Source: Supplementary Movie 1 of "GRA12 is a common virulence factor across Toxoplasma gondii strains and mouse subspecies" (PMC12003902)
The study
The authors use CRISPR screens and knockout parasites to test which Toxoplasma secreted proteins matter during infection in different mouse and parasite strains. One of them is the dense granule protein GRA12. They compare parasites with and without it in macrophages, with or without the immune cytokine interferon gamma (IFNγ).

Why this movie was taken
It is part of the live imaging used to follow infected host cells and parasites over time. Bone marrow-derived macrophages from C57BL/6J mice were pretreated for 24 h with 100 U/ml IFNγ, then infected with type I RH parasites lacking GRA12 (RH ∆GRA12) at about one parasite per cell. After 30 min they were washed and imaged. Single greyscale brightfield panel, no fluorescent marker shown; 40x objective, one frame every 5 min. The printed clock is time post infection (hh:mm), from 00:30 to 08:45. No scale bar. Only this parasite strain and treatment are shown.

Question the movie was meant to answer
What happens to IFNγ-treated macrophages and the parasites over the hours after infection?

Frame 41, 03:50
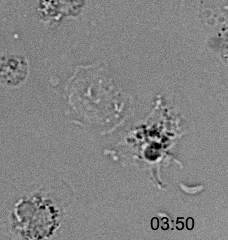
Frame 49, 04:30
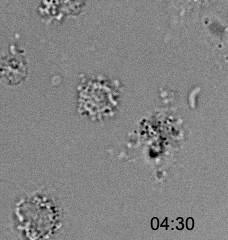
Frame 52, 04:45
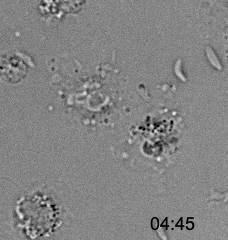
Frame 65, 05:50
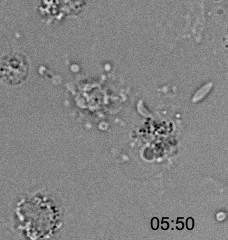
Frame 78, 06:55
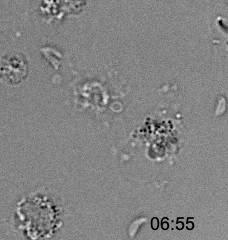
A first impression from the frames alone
Separate-looking vesicles around one corpse all vanish within one 5 min interval, while the neighbour's vesicles persist. Seen: thin radiating pieces left at 04:55 (frame 54) shorten into rods at 05:10 and round into well-separated bright vesicles by 05:25 to 05:50. Between 05:50 and 05:55 nearly all disappear and the cell body becomes a low-contrast remnant. The vesicles beside the central corpse keep their places and contrast across the same interval, so a focus or illumination change does not explain it. Established: membrane tubes that lose tension or their cytoskeleton bead and round up. Inference: independent leaky vesicles should burst at scattered times. Near-simultaneous loss suggests they were still joined to the corpse by tethers too thin to see and shared one fluid space that failed once. A common lytic trigger, or a parasite or floating cell sweeping them away, are alternatives. The notes call this membrane failure but do not explain the synchrony.

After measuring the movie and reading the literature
Vesicles around a dead macrophage vanish together
About 80 minutes after one infected macrophage shrank, 9 of 13 bubbles and fragments around its corpse disappeared within the same five minutes and the other four dimmed, while the debris of the dead cell beside it hardly changed.

Most of the bubbles around one dead macrophage were lost in a single five-minute step. Why they went together remains open: the one direct test of hidden tethers failed at the stage that matters.

The flatter macrophage shrinks at about 04:30. Thin radiating pieces are left around it and round up into bright vesicles at different times, the first by 05:10 and the last by about 05:35. I chose 13 spots outside the body at frame 58 and followed them. All 13 lasted through seven intervals. Between 05:50 and 05:55, 9 of 13 fell below detection and the other four dimmed. The bright area around the corpse fell from 198 pixels to 9 and stayed low.

This is not an imaging fault. Drift was half a pixel or less, the neighbouring corpse kept 28 of 30 bright spots, three other cells kept every spot, and an older vesicle right beside the lost ones was unchanged. The first reader's observation is confirmed, with corrections: not every vesicle went, and four of eight had already dimmed, one of them to 55%.

Lysis in place is the best reading, by inference. The vesicles were steady just before, the body changed texture in the same interval, and a faint ring stayed where the largest bubble had been. Residue is clear at only three of eight sites, and a parasite was near in frames 65-66, so removal by flow is unlikely but not excluded.

The reader's cause was tethers and one fluid space. A bridge to one vesicle beat all 40 control directions, but after masking a small bead on its path it remained only at the earlier strand stage. Uneven dimming also argues against one freely mixed space. A trigger shared by separate vesicles is as likely. The chance calculation excludes independent timing, not such a trigger.

The paper describes the burst; its only figure of this movie stops at 04:50. The supplements and review file that I read do not mention the later loss. Nearest in print are beaded strands sharing cytosol with a dying monocyte and NINJ1-dependent lysis of macrophage apoptotic bodies. What is left as new is the timing, in one cell, with no dye, no replicate and no comparison condition, so nothing follows about GRA12 or IFNγ. Imaging every few seconds with a cytosolic dye would decide between tethers and a shared trigger.

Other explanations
1. Common lytic trigger on separate vesicles of one age and origin (for example NINJ1-type rupture machinery). For: uneven dimming before the loss; failed tether test at the round stage; NINJ1 promotes lysis of macrophage apoptotic bodies (PMC12401683). Against: needs tight timing; 0 of 13 spots lost in the seven earlier intervals. The chance figure of 5e-7 excludes independent timing only, not this rival. Likelihood 0.4.
2. Vesicles swept away by flow, a floating cell or a parasite. For: a parasite lies just east of the corpse in frames 65-66; 5 min gaps hide transport; residue at 5 of 8 sites is within the control range. Against: loss on all sides, change in the body, remaining ring, 4 of 13 spots left in place but dimmer, older vesicle and neighbour's debris unmoved. Likelihood 0.13.
3. Retraction into the body. For: local brightening in the body at (105,100) and (85,88-94). Against: no inward motion just before; body texture fell overall. Likelihood 0.06.
4. Focus, illumination, drift or encoding. Against: neighbouring controls. Likelihood <0.02.
5. Field-wide lysis. Against: other corpses and cells kept their spots. Likelihood <0.02.

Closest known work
Nearest: PMC4490561 (passages opened): dying monocytes form beads-on-a-string strands, free GFP fills body and beads, and a plain strand can bead within 10 min. Same: strands turning into beads around a dying phagocyte. Differs: apoptosis without infection; beads shear off; no joint lysis in the passages read.
- PMC12401683 (passages opened): macrophage apoptotic bodies lyse over hours, partly through NINJ1. Same: delayed lysis of shed vesicles. Differs: isolated bodies and endpoint assays; timing of body and vesicles not compared.
- PMC12817897 (passages opened): influenza-infected macrophages with tethered beaded vesicles, 5 min interval. Differs: vesicles pulled back, re-fused or re-internalised.
- PMC9754625 (passages opened): NINJ1 and glycine in whole-cell rupture. PMC6288192 (passages opened) and PMC6294780 (passages opened): secondary necrosis and pyroptosis; no match in what was read.
- Migrasome reviews: search entries only.
LEFT AS NEW: the synchrony of vesicle loss with a change in the corpse, in one cell. Ten searches returned no such report; this does not show that none exists.

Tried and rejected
- Tether test looked positive for N2 at three stages, but masking the inner bead removed it at the round stage and after the loss; only the strand stage stays positive, on five sample points. S2 failed after masking. N1, W1, S1 and SE1 were never positive.
- Residue test: above the same-annulus 95th percentile at 3 of 8 sites only.
- Ring fit for the large bubble locked onto the corpse edge (radius 4 px) and was dropped; that bubble is described by eye.
- Central corpse as a repeat: weaker, and coincident with the flat cell's shrinkage.
- Single early loss at (141,110): owner unknown; a parasite contaminates frame 65.
- Chance figure 5e-7 treats vesicles as independent and was computed on eight vesicles picked at frame 65; the follow-up from frame 58 replaces it as the main evidence.

